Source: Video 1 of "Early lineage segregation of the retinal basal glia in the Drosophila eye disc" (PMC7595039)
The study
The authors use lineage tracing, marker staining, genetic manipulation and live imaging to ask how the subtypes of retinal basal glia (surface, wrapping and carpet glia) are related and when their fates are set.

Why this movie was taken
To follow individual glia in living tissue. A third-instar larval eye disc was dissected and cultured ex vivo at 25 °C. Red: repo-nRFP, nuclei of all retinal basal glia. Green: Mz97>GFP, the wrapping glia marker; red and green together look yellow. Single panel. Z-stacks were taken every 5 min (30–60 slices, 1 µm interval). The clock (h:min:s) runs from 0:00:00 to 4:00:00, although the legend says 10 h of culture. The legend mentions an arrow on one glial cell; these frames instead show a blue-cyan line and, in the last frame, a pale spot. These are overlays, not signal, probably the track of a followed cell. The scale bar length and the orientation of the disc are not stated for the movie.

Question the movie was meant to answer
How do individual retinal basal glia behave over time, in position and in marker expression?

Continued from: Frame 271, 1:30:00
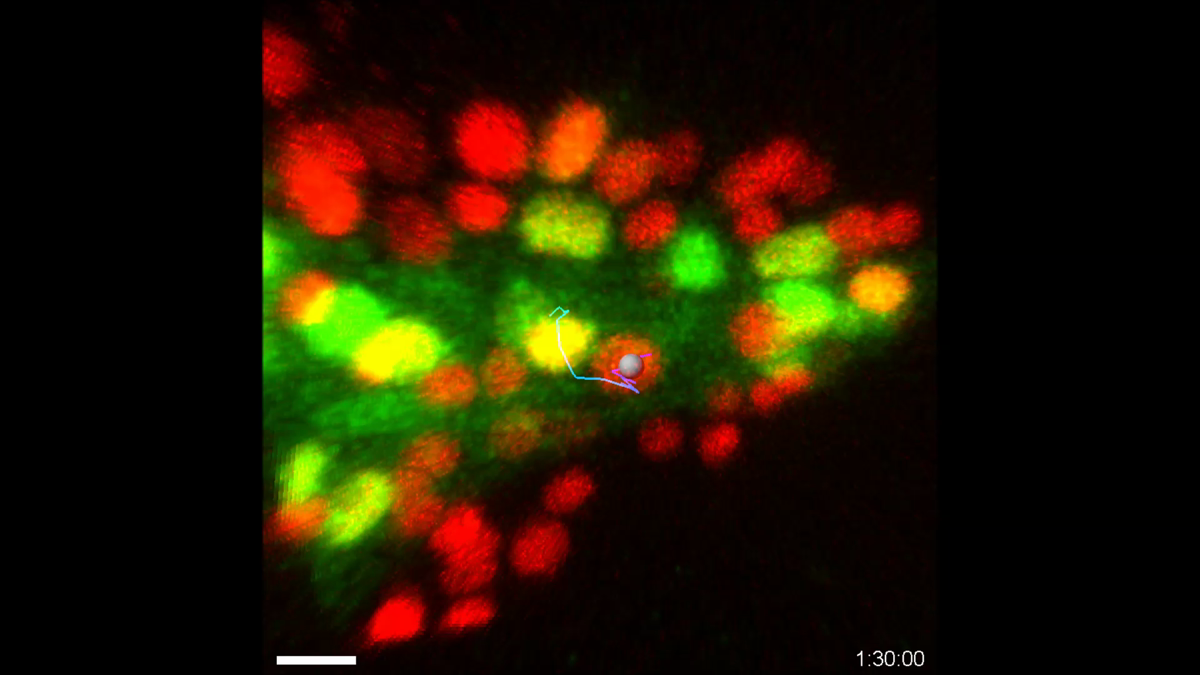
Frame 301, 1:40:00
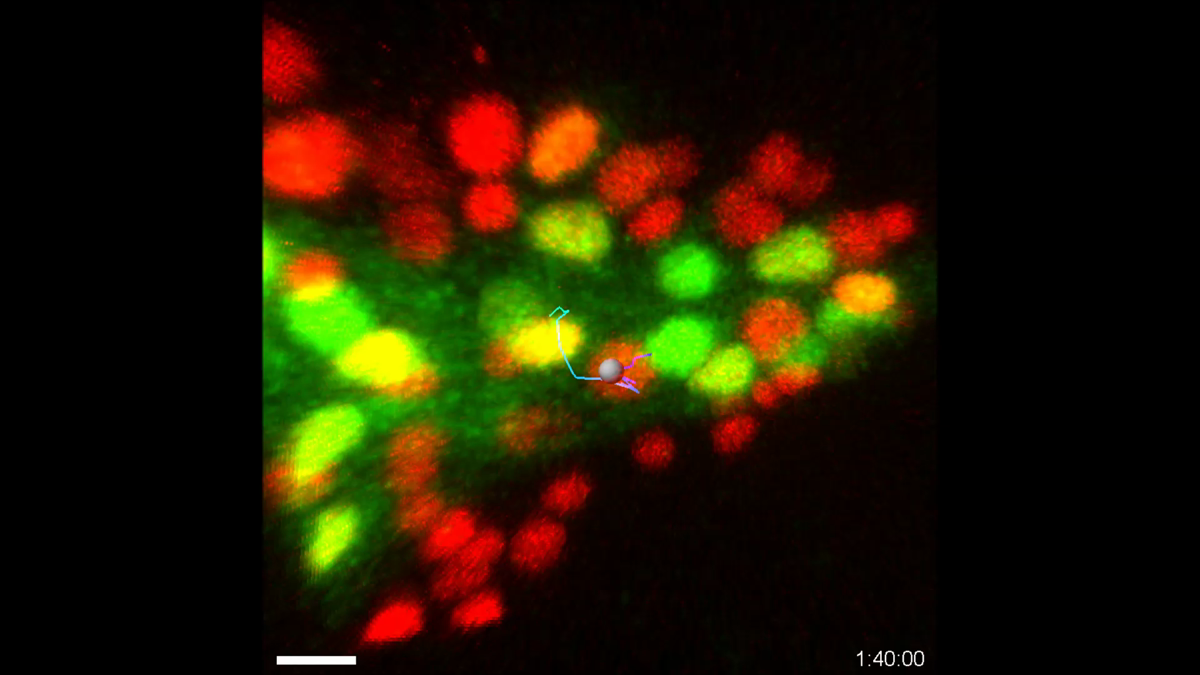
Two wrapping glia probably made the fastest move so far, leaving the crowded narrow end for the interior. A strongly Mz97-positive nucleus appears to have travelled almost two nuclear diameters toward the broad end in ten minutes, with a more Repo-rich companion about one diameter behind. The bright body they probably came from has largely cleared, exposing a nearly stationary Repo-rich nucleus, so its mixed signal was superposition. Moving so far past static neighbours suggests active traction along axons or glial processes, though ascent from another depth remains possible.

The leader now touches the followed cell, which stays Mz97-poor. That nucleus barely moved, less than its tracking marker, and its contact with the Mz97-positive cell ahead has loosened slightly as that cell moved on.

At the lower flank, the travelling wrapping glial cell continued outward by about half a nuclear length, while its edge companion went inward. Even adjacent wrapping glia therefore follow separate routes. No marker switch is evident.

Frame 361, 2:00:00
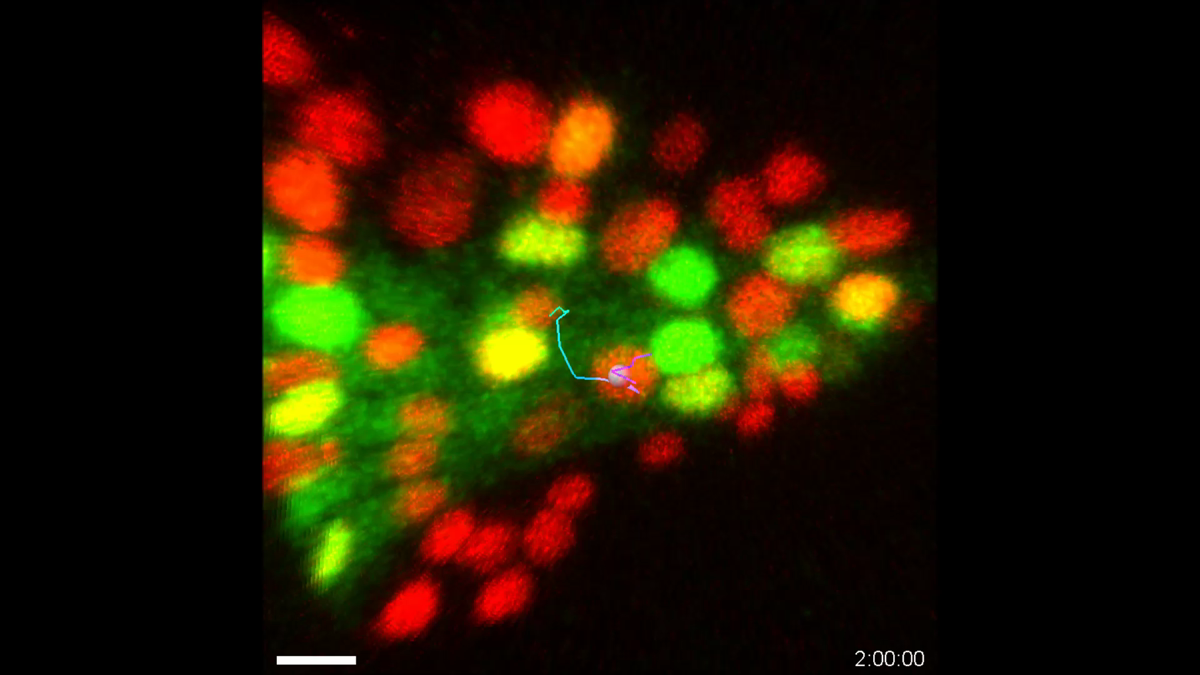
The wrapping program is strengthening in individual cells while the glia keep moving. A Repo-bright cell near the upper flank, traceable from the start, has slowly raised its Mz97 signal almost threefold in two hours, although it lies in tissue with little GFP and the Mz97-poor nucleus beside it stays dark. A weaker Mz97-positive cell just inside it has nearly doubled its signal at steady Repo. So gradual a rise in separate cells fits GFP accumulating as the marker program proceeds, and ten-minute comparisons were too short to show it.

The Mz97-poor glia are also travelling. Near the upper flank, a Repo-rich nucleus advanced more than one nuclear diameter toward the narrow end over twenty minutes, passing under or over a Mz97-positive nucleus that slipped the other way. Such opposed movement fits individual traction along axons or neighbouring glia, perhaps at different depths.

The followed cell made almost no net progress. Its track backs up and then returns, while the strongly Mz97-positive nucleus beside it slid partly over it and withdrew. The overlap briefly looked double-positive, yet the followed cell emerged still Mz97-poor, so this was superposition rather than a marker switch.

Behind it, the bright Mz97-positive nucleus moved about half a diameter toward the broad end, mostly in the last ten minutes. Near the lower flank, an elongated Repo-rich body resolved into two nuclei; separation of overlapping cells is likelier than division, since no mitotic figure was visible.

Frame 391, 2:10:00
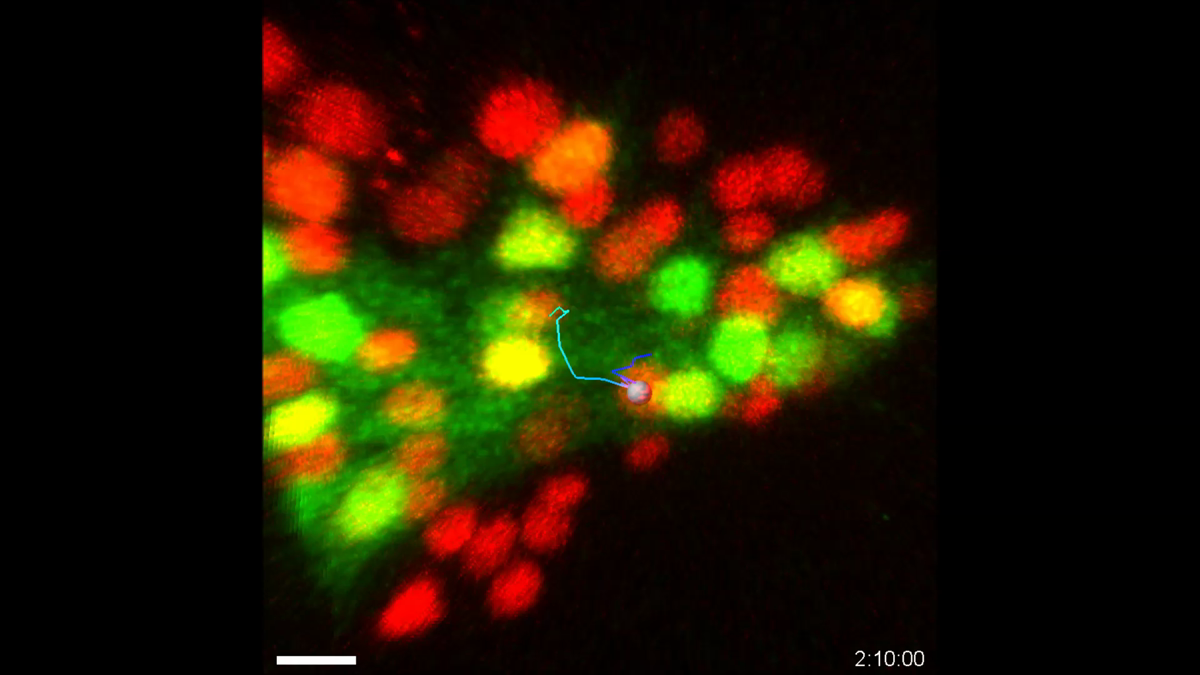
Wrapping glia are swapping neighbours, and the followed cell is still going back and forth. The strongly Mz97-positive nucleus that had touched the followed cell slid about three quarters of its diameter toward the narrow end, while the two Mz97-positive nuclei flanking it barely moved. This selective step again suggests active pulling of one cell or nucleus. The followed nucleus shifted roughly a third of a diameter in the same general direction, against the rest of its marked track, and now abuts the Mz97-positive nucleus left behind. It remains Repo-rich; the mixed signal at their border is probably overlap.

At the lower flank, the slender Mz97-positive nucleus appears to have come back inward about one diameter, now larger and rounder. Reorientation or a depth change could explain this better than new expression, although another cell may have replaced it.

Near the upper flank, an elongated Repo-rich body has resolved into two smaller nuclei. Separation is likelier, but the ten-minute gap could hide a division.

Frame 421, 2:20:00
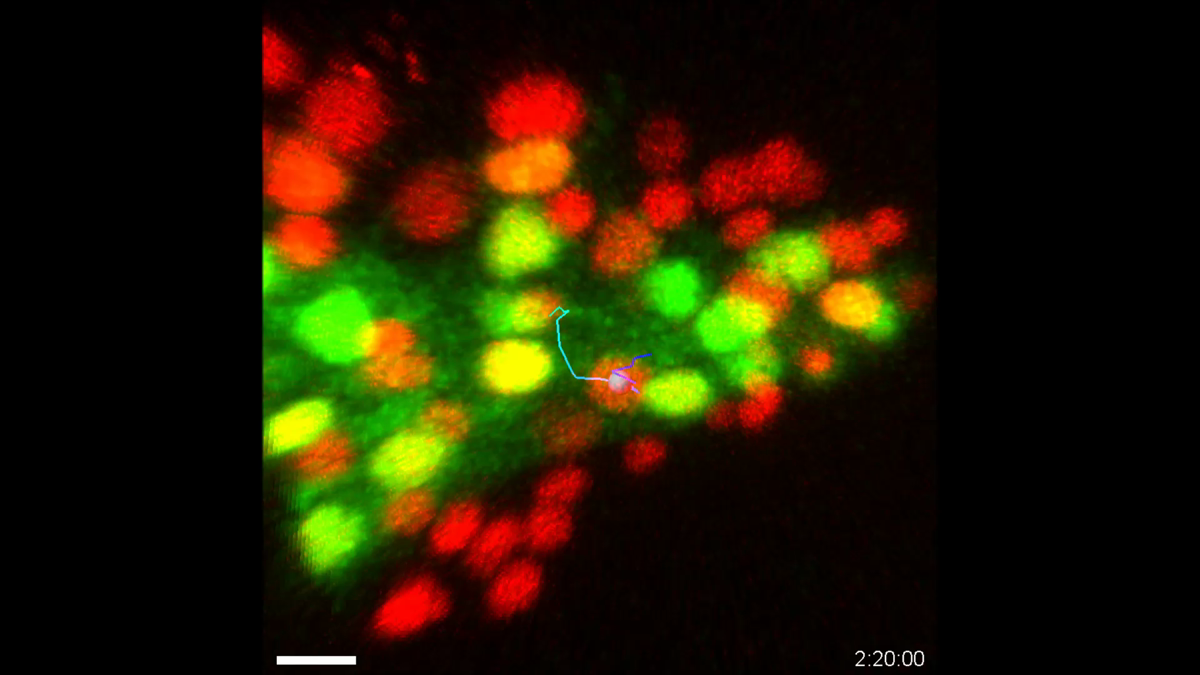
The followed cell has reversed again, and wrapping glia around it are still changing partners. Its nucleus advanced about a third of a diameter along the track toward the broad end, and the Mz97-positive neighbour shifted less, leaving it better exposed. It is still Repo-rich and Mz97-poor, so the mixed signal at their border was overlap.

Near the lower flank, one Mz97-positive nucleus has been replaced by two, one inward and one outward of its old site. That symmetry could suggest division, but both are already large and well separated, and no mitotic figure was seen. Two stacked wrapping glia parting, or one arriving from another depth, is likelier.

Near the narrow end, two Mz97-positive nuclei moved toward the broad end; one exposed a compact Repo-rich nucleus, and the other now overlaps a Repo-rich neighbour. At the upper flank, an intermediate-Mz97 nucleus slid about half its length the same way, while the Repo-rich nucleus beside it edged oppositely. Individual traction, perhaps in different layers, fits better than drift.

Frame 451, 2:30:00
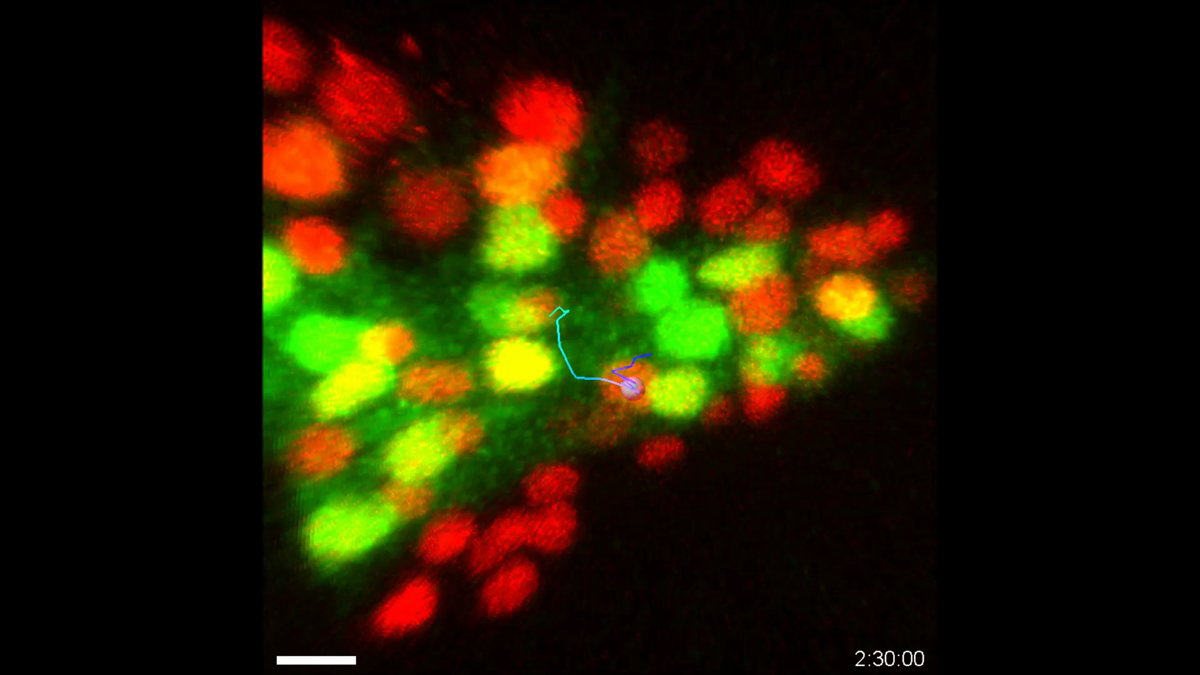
Wrapping glia at opposite ends of the field are now moving toward each other, so the interior is not carried by one common flow. Near the broad end, an elongated Mz97-positive nucleus travelled about one length inward, leaving a Mz97-poor neighbour almost in place and coming to rest against the large strongly Mz97-positive cell. Ahead of it, a Repo-rich nucleus slid more than half its length the same way.

Toward the narrow end, a strongly Mz97-positive nucleus moved about half a diameter, and an intermediate one about two-thirds of its length, toward the broad end. Between them a Repo-rich nucleus stayed nearly put and emerged still Mz97-poor, so its mixed border was overlap. Nuclei passing stationary neighbours fit individual traction, probably along axons or glial processes.

The followed cell slipped back slightly toward its nearly motionless Mz97-positive neighbour, undoing much of its last advance. Despite repeated contact with wrapping glia, it shows no clear Mz97 gain.

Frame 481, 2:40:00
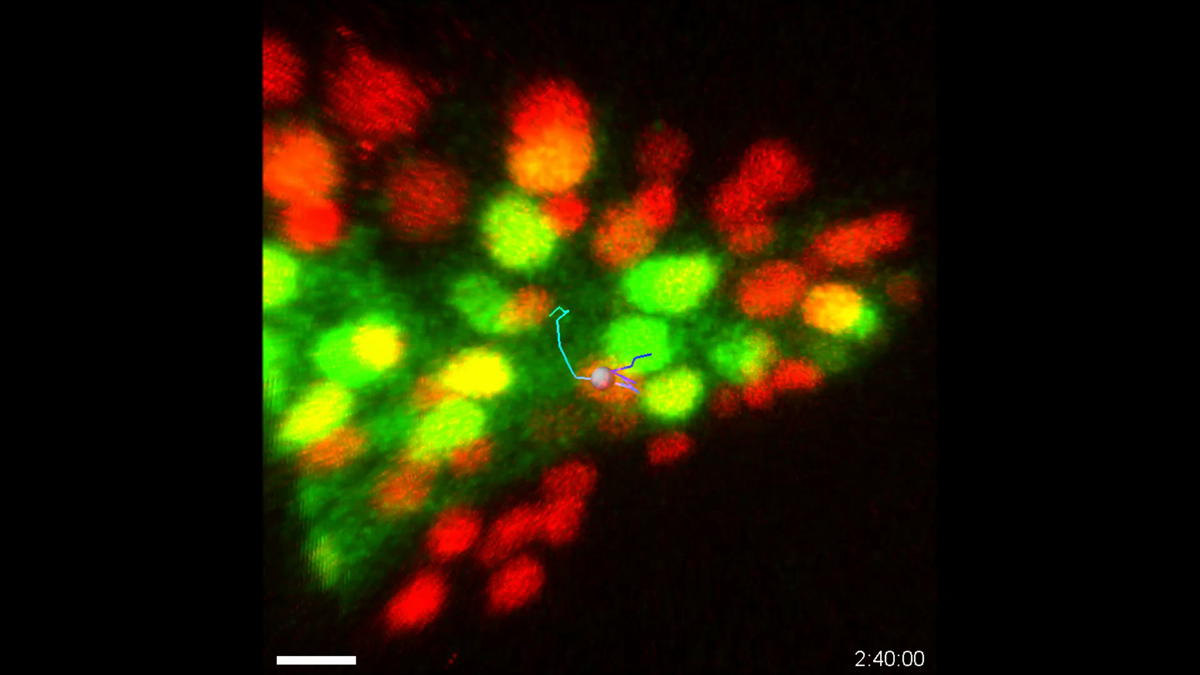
Wrapping glia beside the followed cell are moving together toward the broad end, and the followed cell has reversed again to go with them. The strongly Mz97-positive nucleus above it travelled about three quarters of its diameter and now partly overlaps its edge. Another nucleus, with more Repo, slid over half its length up to a strong Mz97 cell, so the pair looks like one elongated body. Meanwhile a Mz97-poor nucleus behind them and the Mz97-positive cell abutting the followed nucleus hardly moved, so traction on individual cells still fits better than drift. The followed nucleus moved less than its marker and remains Mz97-poor.

At the upper flank, an intermediate-Mz97 nucleus slid the other way, under or over a Repo-rich neighbour, exposing a rounded wrapping-glia nucleus.

The large Mz97-positive nucleus at the lower broad-end edge has nearly vanished, leaving faint GFP and an exposed Mz97-poor nucleus. GFP is too stable for such a loss, so it probably left the imaged volume.

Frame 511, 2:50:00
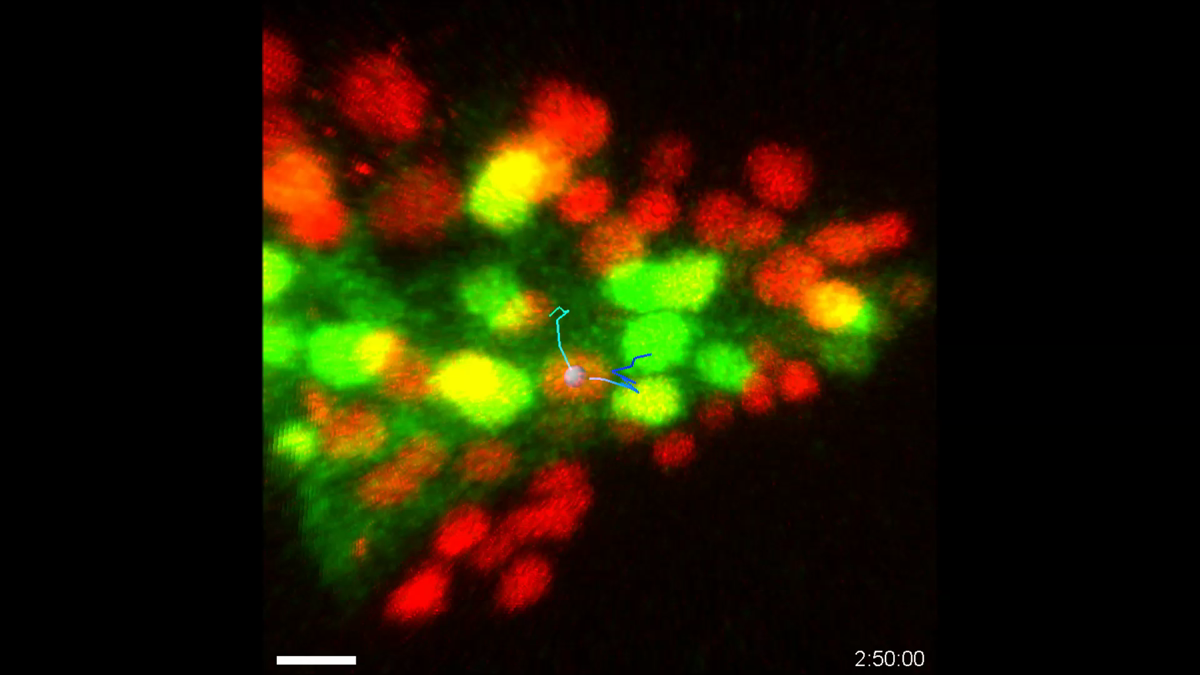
The followed cell has broken from its back-and-forth into a larger step, separating from the wrapping glia it had been touching. Its nucleus moved about half a diameter toward the broad end. The Mz97-positive nucleus above it shifted slightly the opposite way and the one below followed only partway, so active traction fits better than drift. Now that it stands clear, the followed nucleus is Repo-dominated with weak Mz97 signal. Neighbouring nuclei no longer explain that signal; low expression of its own or surrounding wrapping-glia processes could.

Behind the lower flank, a strongly Mz97-positive nucleus apparently slid almost one diameter inward and now overlaps a brighter one, exposing Mz97-poor nuclei. At the upper flank, a wrapping-glia nucleus moved over half a diameter outward, under or over an intermediate-Mz97 nucleus; their shared brightness is probably summed signal. The Repo-rich nucleus beyond shifted the other way. Wrapping glia therefore approach and leave the flank zones without any clear marker switch.

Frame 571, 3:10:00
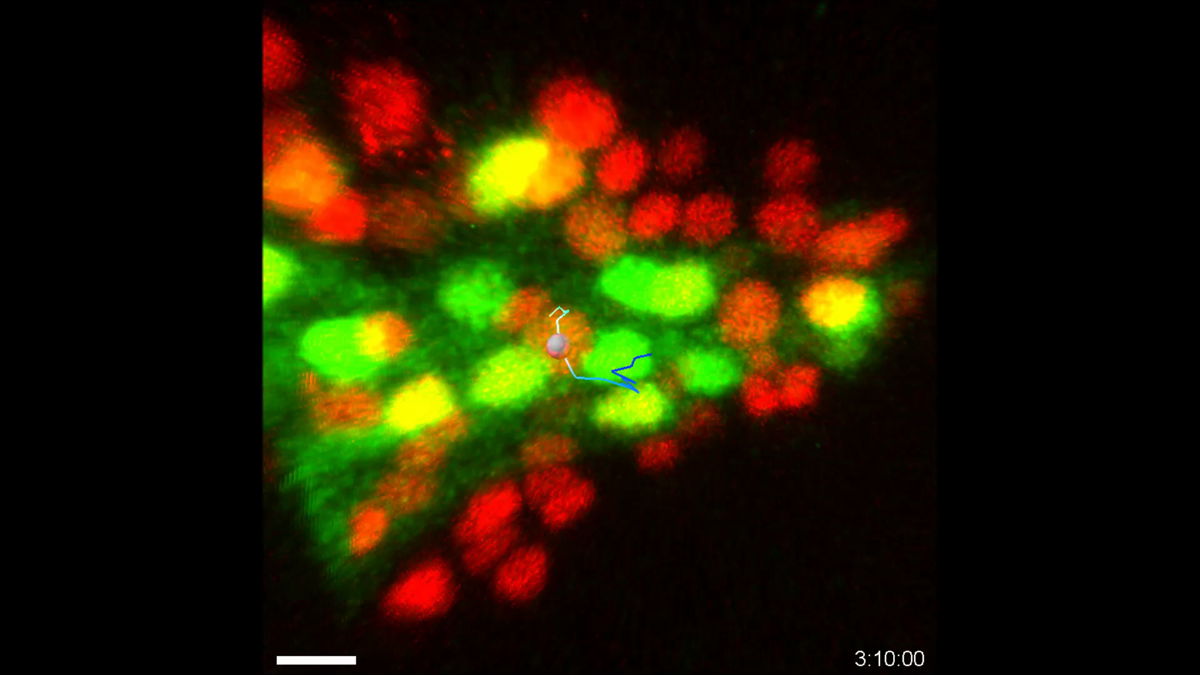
The followed cell has changed course, turning across the disc toward the upper flank, and its Mz97 signal is beginning to rise. Its nucleus hardly moved for ten minutes while a Mz97-positive nucleus closed up beside it, then travelled more than half a diameter between wrapping glia. It now abuts a Mz97-poor nucleus and the strongly Mz97-positive cell it had just left, which followed it toward the broad end. The turn is probably active traction in a new direction, though being squeezed aside by its new neighbour could contribute. It is still Repo-dominated, but Mz97 signal covers the whole nucleus and stands about 40% above the tissue around it, against about 15% at the last step. Low expression of its own is now a real possibility, although wrapping glia crowd it on two sides.

The brightest interior body split as its two Mz97-positive nuclei moved apart, confirming that their shared brightness was summed signal. Near the narrow end, a Repo-rich nucleus with low Mz97 moved almost one diameter inward, mostly in the first ten minutes, so Mz97-poor cells also enter the wrapping-glia zone without switching at once. Two Mz97-positive cells disappeared from the broad-end edge, probably by leaving the imaged volume.

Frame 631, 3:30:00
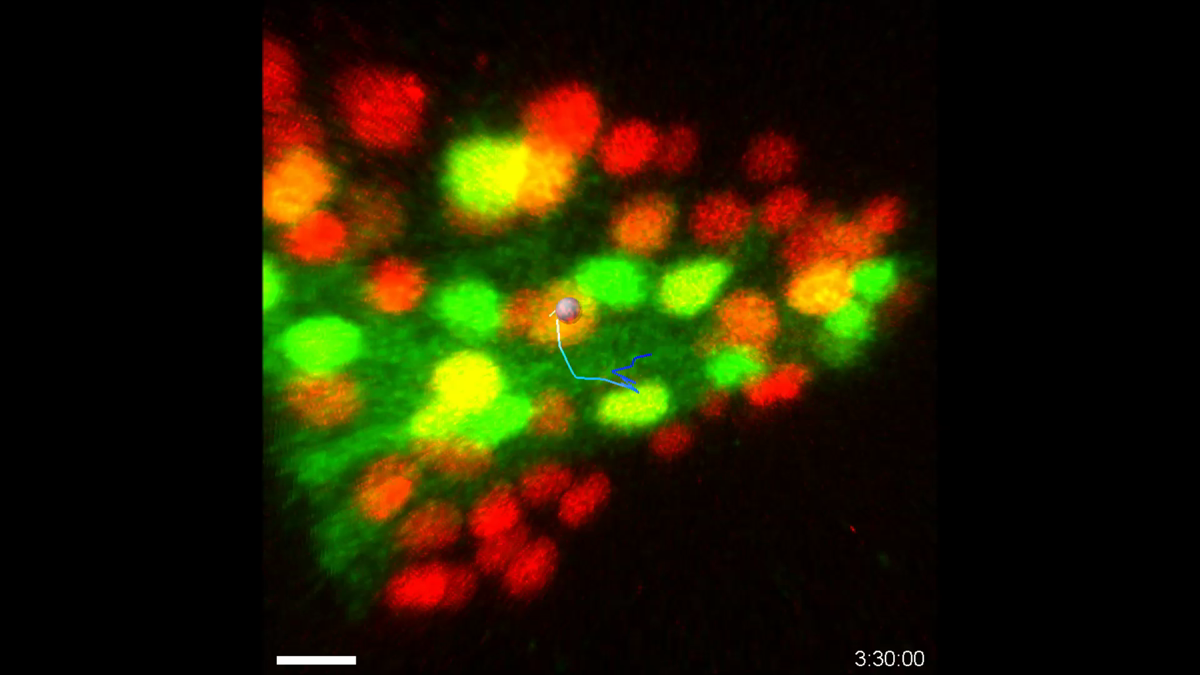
The followed cell now probably carries Mz97 of its own while wrapping glia overtake it. Its Repo signal is steady, but Mz97 has risen across the whole nucleus: at the middle time point it was about one and three quarters times as bright as the surrounding tissue, and now, although a wrapping-glia nucleus covers one edge, the sides away from that neighbour are still clearly above background. Overlap with one neighbour cannot fill the nucleus in this way, so the wrapping marker is probably switching on; thin processes above or below could add signal.

The strongly Mz97-positive nucleus that had been abutting it slid beneath or above its lower edge and probably travelled about two nuclear diameters in twenty minutes, toward the broad end and lower flank, in two steps of similar size. The followed nucleus instead edged about a third of a diameter toward the upper flank. Such opposite paths from one contact point fit traction on individual cells, and contact alone does not make them travel together.

Ahead, a Mz97-dominant and a Repo-richer nucleus briefly stacked, then apparently passed each other. A Repo-rich nucleus near the broad end moved off its Mz97-positive partner and emerged Mz97-poor, so there superposition was real. At the narrow end, two small Mz97-positive nuclei now stand beside a Repo-rich one; separation of stacked cells is likely, since no division of Mz97-positive nuclei was seen in other cultured discs (PMC5042436).

